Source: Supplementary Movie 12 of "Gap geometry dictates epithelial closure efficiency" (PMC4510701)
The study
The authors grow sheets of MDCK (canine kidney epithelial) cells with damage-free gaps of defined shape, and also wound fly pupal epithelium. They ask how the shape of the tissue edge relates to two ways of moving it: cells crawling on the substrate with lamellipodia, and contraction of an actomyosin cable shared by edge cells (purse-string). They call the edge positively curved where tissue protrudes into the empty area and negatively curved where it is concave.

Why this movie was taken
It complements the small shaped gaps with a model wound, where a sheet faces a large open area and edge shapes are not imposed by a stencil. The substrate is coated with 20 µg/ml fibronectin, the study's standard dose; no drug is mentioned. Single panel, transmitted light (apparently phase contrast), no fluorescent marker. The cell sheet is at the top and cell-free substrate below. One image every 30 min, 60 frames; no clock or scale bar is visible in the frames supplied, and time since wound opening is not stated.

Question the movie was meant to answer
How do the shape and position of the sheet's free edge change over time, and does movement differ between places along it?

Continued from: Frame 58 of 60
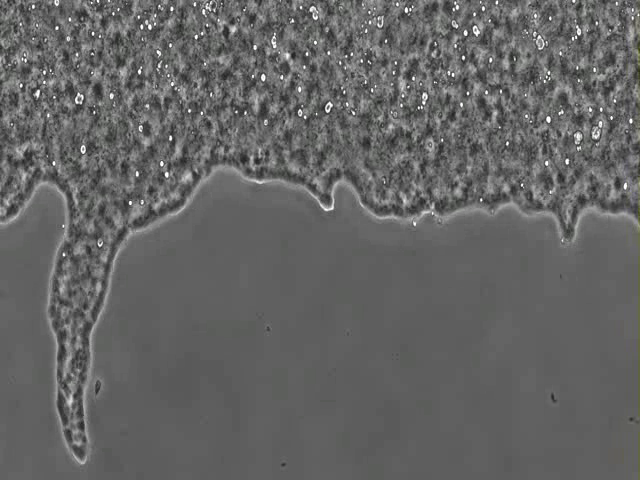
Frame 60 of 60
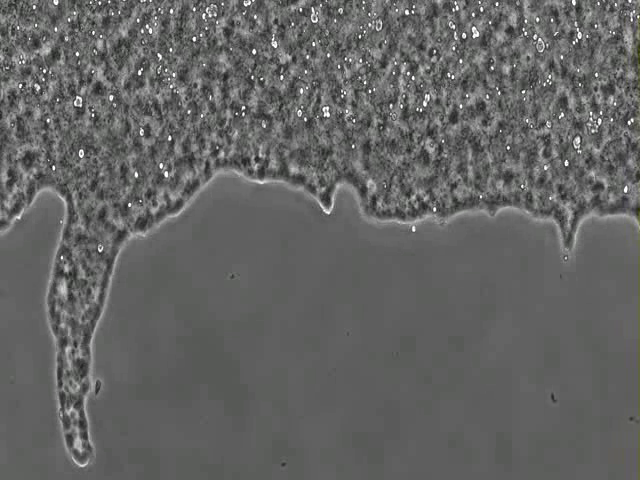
The border cells of the youngest right-hand finger lead the final hour. Its tip gains about three times as much as the long finger's, mainly in the first half hour, while narrowing to a point. The rounded body beside it ends up just ahead of the visible tip, perhaps riding on a thin lamellipodium too faint to resolve, or simply pushed along.

The long finger's cells nearly stop advancing, and their point widens into a round, bright-rimmed front, probably ruffling again. The body near its base now moves farther than the tip, so followers may be catching up rather than stretching, if it has not rolled.

The left concavity, the tight central hollow and the right-hand notch all advance farther than the long finger's tip, and even the wide concavity, which lagged for most of the movie, at least keeps pace with it. Across the movie, outgrowths start, stall and restart whereas many hollows smooth, consistent with local crawling plus edge tension. Curvature alone does not set speed, and a cable remains inferred.

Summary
The MDCK sheet advances as a junction-coupled collective whose border cells probably combine lamellipodial crawling with tension along the shared edge. At 0 h the densely packed sheet has a nearly straight margin with small teeth. By 2 h border cells push out several blunt lobes. From about 2.5 h one finger forms, stalls by about 4.5 h and is overtaken at about 5 h by its neighbouring lobe, which becomes the dominant finger.

Between 7.5 and 22.5 h that finger's tip travels far ahead while its lead passes between one or two cells and a broader front. Its shaft probably lengthens by stretching and by inflow of followers; its base widens as the first finger merges into it. New fingers arise from concave edge at about 19–22 h and from the right margin at about 27–28 h. By 29.5 h the long finger has slowed, its tip having advanced roughly five times as far as the wide concavity beside it, which fills fastest in the last 6 h.

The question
The movie answers this partly. It clearly shows that the edge changes from nearly straight to fingered and that movement differs along it (frames 1, 16, 31, 46, 60). The farthest advance occurs at a strongly positive tip. Yet positive curvature does not predict speed, since the first finger and central lobe nearly stall (frames 13–35). Concave edge usually moves more slowly and often smooths, but some hollows match or outpace fingers late (frames 55–60), while others sharpen or sprout fingers (frames 8, 42–46). This is consistent with crawling at tips plus tension in hollows. Without actin, myosin or traction data, purse-string contraction cannot be distinguished from cells spreading in from the flanks.

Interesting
1. The long finger's flanks produce no lasting side branch, although they face open substrate for about 20 h. In another wounded-monolayer study, further leaders did emerge from existing outgrowths after about 3 h, and leaders induced by pulling coincided with transient breaks in the peripheral actin cable (PMC6110746). An intact cable along these flanks may therefore be suppressing leaders here. Confidence in the observation is high, in the cause low. Test: image myosin, then cut the flank by laser and look for recoil and new leaders.

2. The long tip slows after about 20 h, to roughly a third of its fastest speed by the last 4 h, while nearby hollows and the right margin speed up. Growing shaft tension, limited follower supply or weakening leaders could explain this. Confidence is moderate, with only one long finger. Test: traction microscopy, nuclear tracking, and severing the shaft to see whether the tip accelerates.

3. Bright bodies at least double in number across the sheet, including far from the edge, with most of the rise after about 18–20 h. Most are specks smaller than a cell, so debris or fragments of extruded, dying cells are likelier than mitoses. Confidence in the increase is high, in its identity low. Test: label nuclei, caspase activity and membrane integrity, and compare with an unwounded sheet at matched density.

